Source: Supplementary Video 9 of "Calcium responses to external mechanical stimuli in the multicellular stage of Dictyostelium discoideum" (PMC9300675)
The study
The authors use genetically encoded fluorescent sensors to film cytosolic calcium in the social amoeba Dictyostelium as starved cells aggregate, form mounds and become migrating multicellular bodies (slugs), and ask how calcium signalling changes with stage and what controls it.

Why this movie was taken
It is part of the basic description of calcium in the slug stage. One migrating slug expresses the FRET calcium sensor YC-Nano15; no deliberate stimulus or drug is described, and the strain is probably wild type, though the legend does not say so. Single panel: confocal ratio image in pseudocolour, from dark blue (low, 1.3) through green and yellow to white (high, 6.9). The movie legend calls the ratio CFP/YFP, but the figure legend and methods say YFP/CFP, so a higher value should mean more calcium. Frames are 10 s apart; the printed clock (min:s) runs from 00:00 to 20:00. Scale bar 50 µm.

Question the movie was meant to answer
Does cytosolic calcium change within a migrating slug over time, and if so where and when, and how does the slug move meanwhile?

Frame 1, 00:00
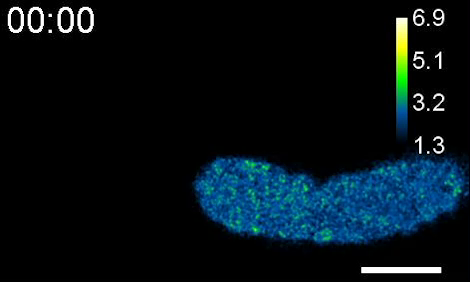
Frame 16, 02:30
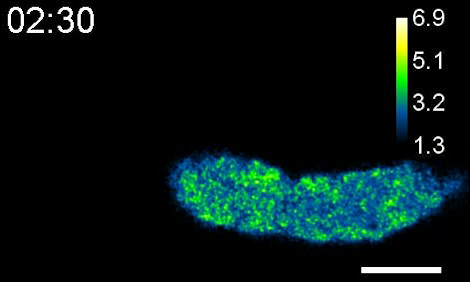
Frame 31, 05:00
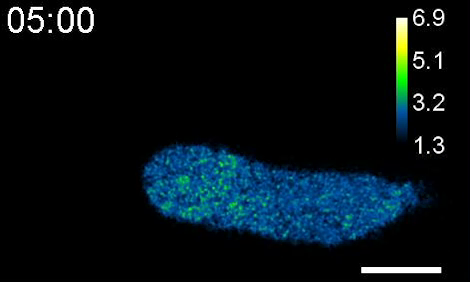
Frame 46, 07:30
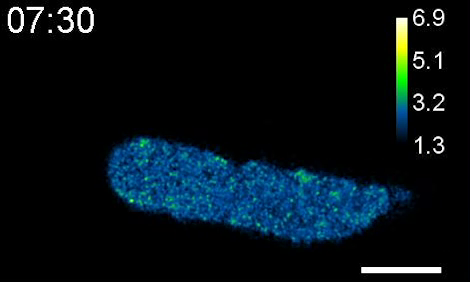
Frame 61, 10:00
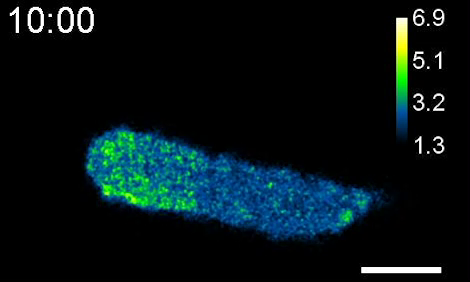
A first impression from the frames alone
Halt, shortening and rebound accompany each whole-lobe firing. In both waves the tip stands still for about a minute while the rear creeps 6-7 µm closer. The tip then advances at 9-12 µm/min before easing to 5-7. The same order occurs twice, and the local firing at 14:10-17:00 brings no full halt. A brief contraction or change of adhesion in front cells, followed by release, would fit, but so would a stall that triggers calcium and later gives way. The rebound outlasts the calcium rise, so any calcium effect would need a slower mediator or stored tension.

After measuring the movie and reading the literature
Slug tip stalls, then surges, at calcium bursts
In one crawling slime-mould slug, the front stood still for about a minute at both of its two calcium bursts while the rear kept moving, and then it sped up; the authors already plot the dip and rise in speed, and think such bursts come from the slug bumping into a surface.

The cause cannot be tested in this movie: it has no DIC panel, no contact readout and no perturbation, and the halt and the calcium rise begin within one 10-s frame of each other. What follows is one slug with two full bursts.

The observation holds. At 2 of 2 bursts the tip stopped: it moved 0.6 and 0.0 um in the first minute against a median of 5.7 um, while the rear moved 5.1 and 7.0 um, near its median of 6.3 um. Four thresholds agree, and tip speed falls below 2 um/min nowhere else. The largest shortenings of the movie, 7-10 um, fall at these two events; the next largest elsewhere is 5.1 um. A faster phase followed both. After the first burst it only matched a speed seen before the burst, and the tip never made up the lost ground; after the second it overshot. A partial slowdown near the weaker local signal was also followed by a mild rise.

The rear kept an ordinary pace, so the shortening needs no contraction, though it does not exclude one. In the paper's two DIC movies of spontaneous bursts, the burst frame is also the frame in which part of the slug touches down, and prodding evokes bursts. A bump that stalls the tip and triggers calcium is therefore the likeliest reading, at about even odds. Three results weaken it. Slowing before the second burst is no more than 30% of burst-free minutes show, and the first burst has none. Outline roughness gave no clear sign of contact. In movie 10 the tip stuck and did not rebound in 280 s, so the full sequence repeats in 0 of 2 other movies. A brake by calcium itself remains a serious rival.

The source paper already plots most of this. Fig. 2b shows the velocity of this slug dipping at each burst and then peaking, and my centroid speed reproduces the curve. The text mentions only the increase and proposes bumping as the trigger. Supp. Fig. 3 shows another tip burst without velocity. What remains is small: in this slug the tip stops outright while the rear goes on, so the reported increase starts from a stall and is at least partly recovery. Tip and rear tracks with DIC in many slugs, wild type and iplA-null with EGTA, would separate bump from brake.

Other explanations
(1) Calcium brakes the front (contraction or adhesion change), about 30%. For: stop and burst start within one frame in 2 of 2; the weaker local signal goes with only a partial slowing. Against: rear pace ordinary; no perturbation. A rear burst in movie 14 does not visibly stop the body, but a pipette is in place. (2) Authors' reading, that velocity rises as an effect of the burst (about 2 min delay), about 12% as sufficient. For: rise after 2 of 2 bursts. Against: each rise starts from a stall; wave 1 only regained an earlier speed; movie 10 has a burst and no rise. (3) Rhythmic motion of internal origin with calcium as passenger, about 5%: two events 8 min apart and no third full one; PMC6478855 reports cAMP waves at about 4-5 in young slugs. (4) Tracking, stage or focus artefact, under 3%: tip and rear move independently, thresholds agree. Light-triggered bursts: not testable.

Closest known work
PMC9300675 (source, opened): same movie; dip and peak plotted, increase stated, contact proposed as trigger. Left over as new: only the separate tip and rear tracks (full tip stop, rear unchanged, 7-10 um shortening) and the point that the rise follows a stall. PMC6345914 (opened at passages): injected cAMP transiently changes slug velocity; different signal and an external stimulus. PMC6478855 (opened at passages): tip-started cAMP waves in confined slugs; no halt described in the passages read. PMC3919814 (search abstract only): calcium channels in shear-driven single-cell motility.

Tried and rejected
Threshold artefact. Random coincidence. Early slowing as a sign that the stall precedes calcium: rejected, 30% of burst-free minutes are as slow and event 1 shows none. In event 2 the rear also sped up from about 3 to 8 um/min over frames 52-58, before firing, so early shortening there is partly the rear's doing. Outline roughness: no clear change. Edge-ramp width drops at both onsets (about 4.4 to 3.5 and 5.0 to 2.7 um), but brighter ratio colours could do this. Background registration failed for movie 10, and movie 11 has a possible stage jump at the burst frame, so no speeds are quoted from either.

